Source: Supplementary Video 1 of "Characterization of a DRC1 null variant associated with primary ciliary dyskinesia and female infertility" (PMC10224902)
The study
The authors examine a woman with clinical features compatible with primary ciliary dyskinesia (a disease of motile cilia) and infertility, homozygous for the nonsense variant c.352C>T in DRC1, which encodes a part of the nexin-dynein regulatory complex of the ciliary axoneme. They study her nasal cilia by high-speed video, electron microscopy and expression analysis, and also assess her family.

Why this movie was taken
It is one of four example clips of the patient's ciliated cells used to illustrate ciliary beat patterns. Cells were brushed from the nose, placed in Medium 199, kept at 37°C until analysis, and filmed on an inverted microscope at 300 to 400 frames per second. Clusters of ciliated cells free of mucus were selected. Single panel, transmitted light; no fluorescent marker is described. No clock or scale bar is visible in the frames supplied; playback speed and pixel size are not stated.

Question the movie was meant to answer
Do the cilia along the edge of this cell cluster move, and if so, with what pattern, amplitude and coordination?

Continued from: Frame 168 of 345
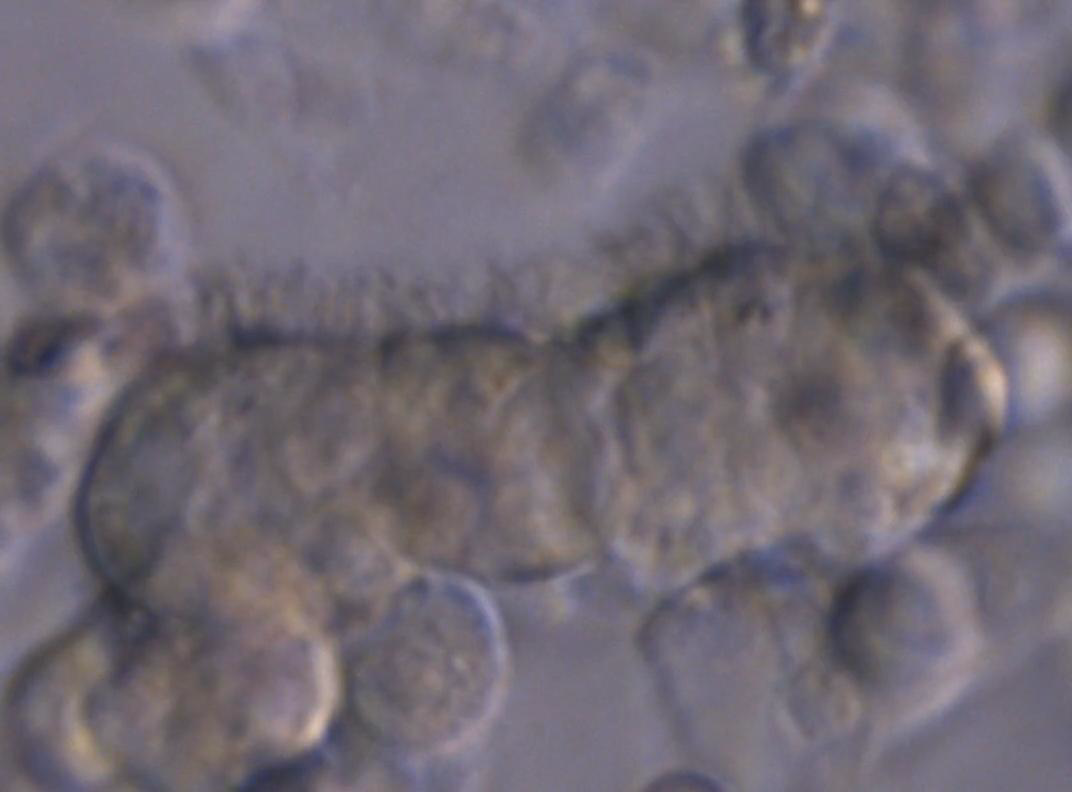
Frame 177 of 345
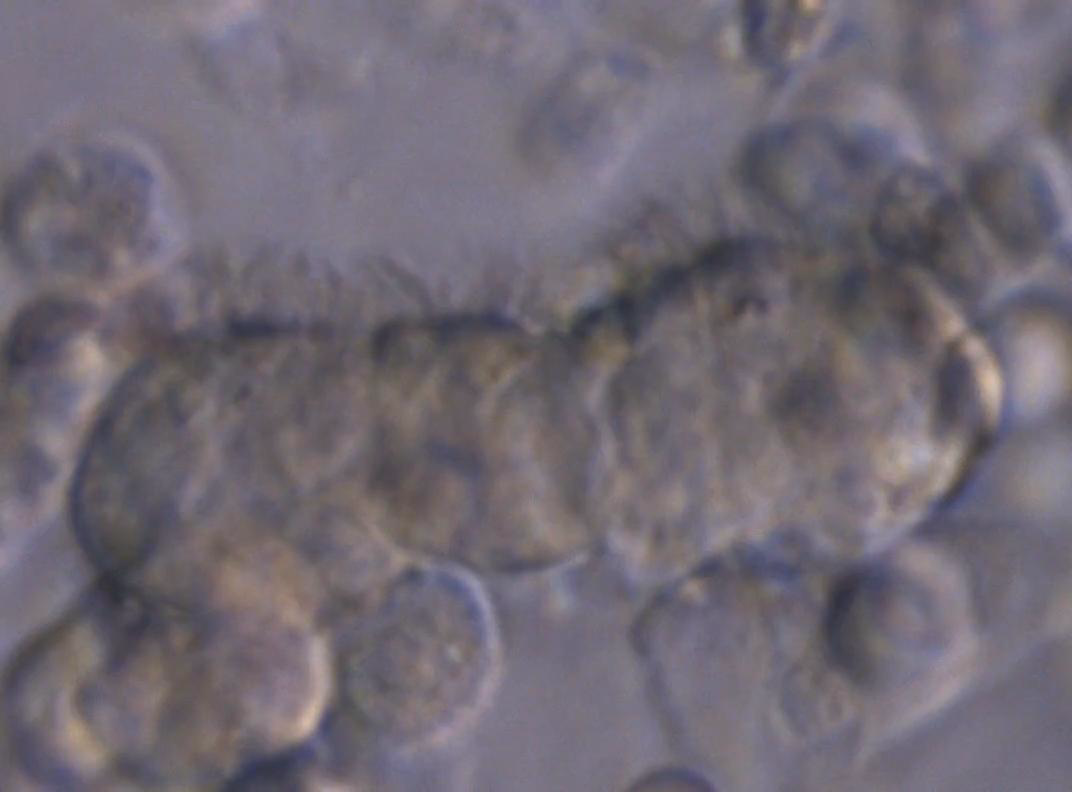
The strip keeps its rhythm through a shallow extra wobble. Its flatter end stays dipped through frame 169 and rises to a crest by frame 171, about eight frames after the last one. It dips again at frames 172 to 173, less deeply and sooner than usual, then climbs. The end also shifts slightly away from the bulging cells, so the strip slides a little as well as pivots. The wobble probably means groups of cilia pull slightly out of step against an elastic tether, although the overall swing still follows the beat.

On the flatter cells, a patch near the middle leans toward the free end at frame 169, gives way to more upright rods, and leans the same way again at frame 177 while shafts beside it stay more upright. The lean returns after about eight frames, the same interval as the rocking, as expected if one beat drives both. Coordination looks local, because neighbouring patches hold different postures at the same moment. The leaning shafts are nearly straight, with tips well clear of the apical membrane, which again fits a shallow beat.

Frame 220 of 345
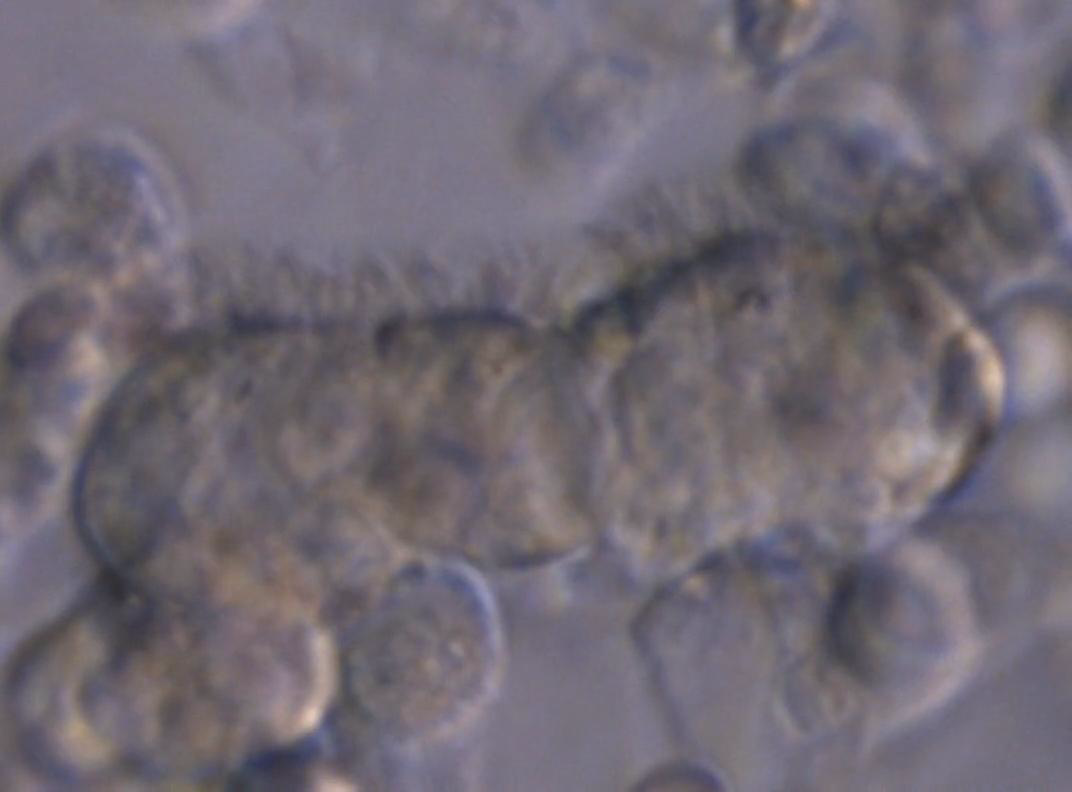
The cilia keep cycling without tiring, and they go on rocking the strip: its flatter end swings through about a fifth of a ciliary length, cresting every six to ten frames, and ends only marginally nearer its ciliated side, with a slight shift toward the bulging end. The swings have not died down, yet they leave no lasting displacement of the cluster, as expected if its attachments keep restoring it.

The patch on the flatter cells that leaned toward the free end has stood up again, and nearby shafts now have mixed, mostly near-upright tilts, so that lean was a phase of the beat and not a fixed deformity. Over the bulging cells, low, arched tufts at frames 191 and 213 alternate with taller, slanted shafts at frames 199 and 220. The arches suggest that neighbouring tips bend or lean together there, so some curvature is made, although the tips remain clear of the apical membrane.

The pale cell above the fringe stays put and may be stuck down. The refractile cell beyond the bulging end creeps farther toward the flatter side, so weak flow cannot be excluded.

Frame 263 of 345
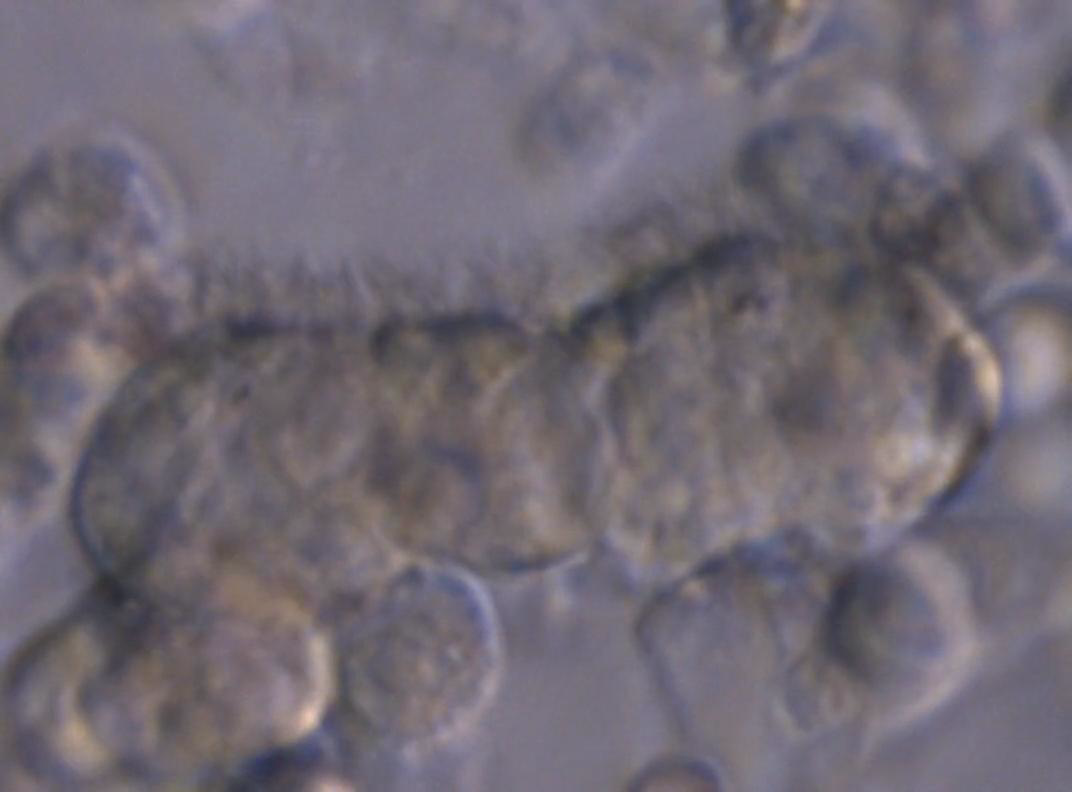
The cilia keep beating against the tethered cluster, rocking it without moving it anywhere, so dynein activity persists but the net force still averages out. The flatter end swings through about a fifth of a ciliary length, as before, and finishes marginally lower, while the bulging end moves less and the pale free cell stays put.

Over the flatter cells, the fringe shortens into denser tufts around frame 234, then returns to fine, mostly upright shafts, with no shaft folding down to the apical membrane. Over the bulging cells, a rounded, dark-edged tuft stands out at frames 248 and 249, gives way to tall slanted shafts at frame 250, and forms again at frames 256 to 258. It therefore returns after about eight frames, the same interval as the beat, so it is a recurring posture in which neighbouring tips curve or lean together and not a fixed clump or a lasting change of focus. Some distal bending probably remains, and "stiff" should not be read as wholly rigid; overlap of several cilia could still exaggerate the curve.

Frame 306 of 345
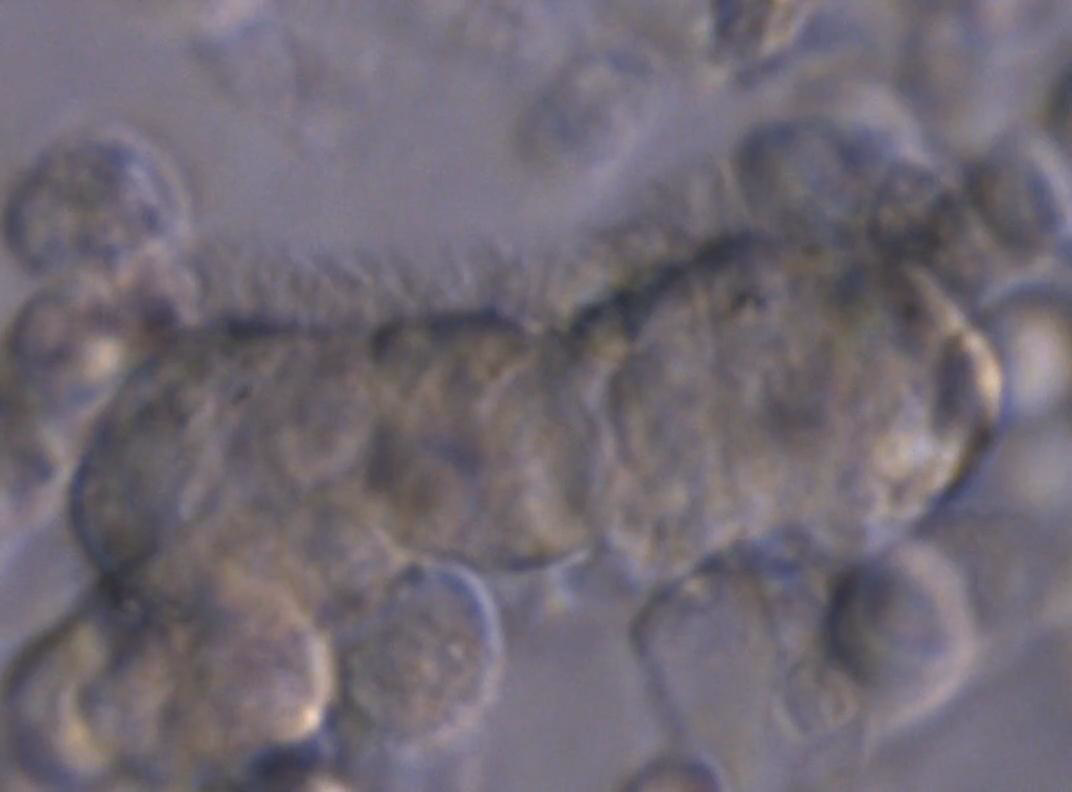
The cilia are still cycling with a small amplitude, and their combined push keeps rocking the cluster without carrying it away. The flatter end swings through about a quarter of a ciliary length, dipping near frames 265, 278, 288 and 295, with a shallower dip near 271, and finishes near where it began. The force has therefore not declined.

Over the flatter cells, fine and mostly upright shafts now share a slight slant across part of the border. Neighbouring cilia can therefore hold a similar posture, but no wave can be followed from cell to cell. The tips remain well clear of the apical membrane, as expected if dynein sliding produces little curvature. Over the bulging cells, the rounded, dark-edged tuft has again given way to separate, slanted shafts, the other phase of the cycle seen there before.

The rounded cell beyond the free end has shifted a little toward the ciliated border and its smaller neighbour has changed outline, probably because beating cilia push or tilt them. This shows local force without demonstrating effective transport.

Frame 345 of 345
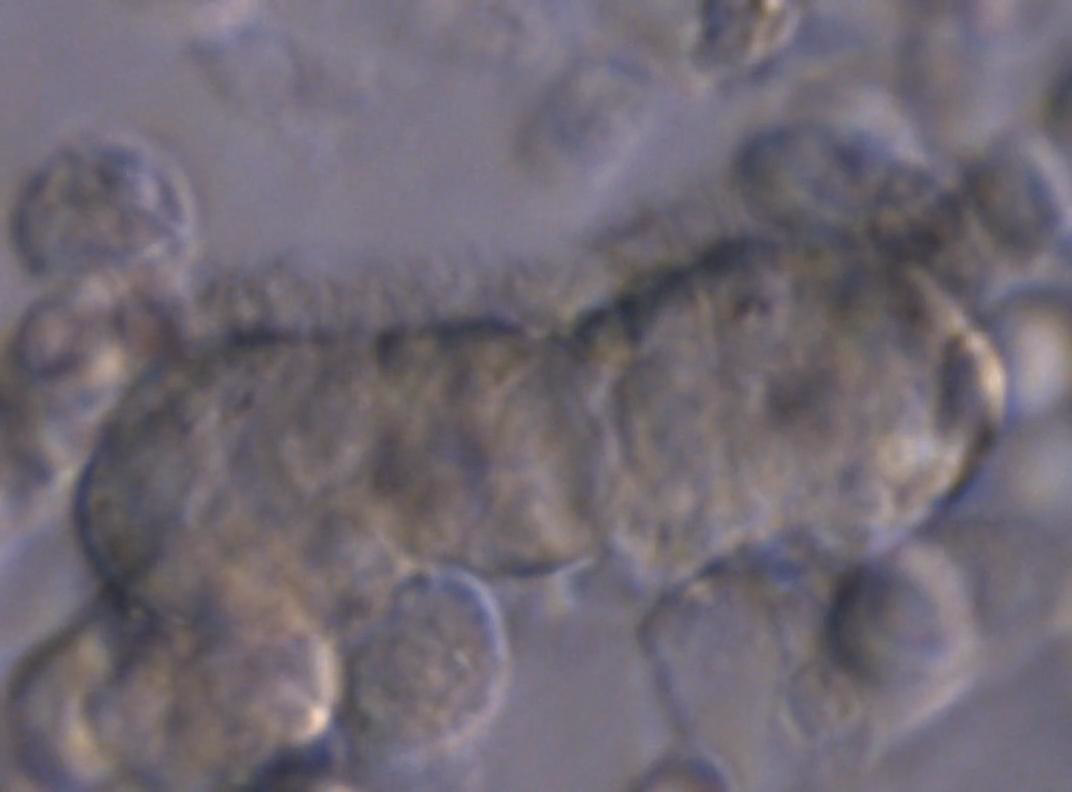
The cilia are still beating at the end of the clip, and their force still rocks the tethered strip without carrying it away. The flatter end dips near frames 311, 317, 324 and 344, with crests between, and its swings are as large as those at the start. At the last dip it shifts slightly toward the bulging, better-anchored end with its attached cells. The small cell at the end of the border repeatedly changes outline, so it is probably being pushed by cilia or bears its own.

The cilia over the flatter cells pass between taller, nearly upright shafts and denser tufts, but measured from the moving apical membrane the fringe is almost the same height at frames 332 and 345. The tufts probably reflect cilia tilting or curving together, with much of the apparent lowering due to the strip's own dip. Tips remain well clear of the apical membrane.

Overall, these cilia beat rhythmically with small amplitude and local coordination. Some shafts curve, so the beat is shallow without being rigid. Impaired nexin-dynein linkage would explain a reduced bend, but the viewing angle could hide deeper bends, and the clip cannot prove the molecular cause.

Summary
Dynein motors in these nasal cilia slide microtubule doublets, and structures including the nexin-dynein regulatory complex normally turn sliding into a shaped bend. The cilia beat from the first frames to frame 345 with no sign of stopping. Their posture repeats about every 20 frames at first and about every 8 frames after roughly frame 69. The size of the movement does not change, and the authors' other motile clips speed up at a similar point, so this is probably a change in frame timing and not in the beat.

The beating cilia rock the epithelial strip throughout. The flatter end swings through about a fifth to a quarter of a ciliary length, with the same period as the cilia, while the bulging end moves about a third as far. This suggests a tethered cluster pushed by cilia and restored elastically. The cluster is never carried away.

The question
The movie answers partly. Movement is clear and rhythmic. Amplitude looks small: tips fall locally by about a tenth to a third of the fringe height and none reaches the apical membrane. The pattern is shallow but not rigid. Straight shafts (frames 130, 154) alternate with low rows of tips (15 to 17, 35 to 37), curved shafts (147 to 151) and arched tufts over the bulging cells (248 to 249, 256 to 258). Viewing angle could still hide deeper bends, and no healthy person's cluster was compared. Coordination is local: patches lean together, as at frames 44, 169 and 177, and many cilia must act together to rock the strip. Frequency cannot be given in hertz. In other patients lacking DRC1, nasal cilia kept a normal frequency with reduced amplitude (PMC9298917), and cultured cilia beat with low amplitude and a somewhat stiff waveform (PMC13177200). This clip is compatible with that but does not prove the cause.

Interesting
First, the low patch of tips over the flatter cells seems to travel toward the free end (frames 14 to 19). In the slowly sampled opening, cilia nearer the bulging end lead by about two frames over half a ciliary length. This may be a short metachronal wave. Confidence is low to moderate, because the lag is much weaker in the faster part. Recording at full frame rate, compared with healthy clusters, would test it.

Second, the rocking shares the cilia's period, so a tethered cluster may act as a force gauge. I am confident of the shared period and unsure which cilia supply the push. Stopping the cilia with a dynein inhibitor should stop the rocking.

Third, a refractile cell beyond the bulging end drifts toward the flatter side, mostly after frame 66, by about one ciliary length. The displacement is clear; ciliary flow is only a possible cause, since the pale cell stays put. Tracer beads would test it.

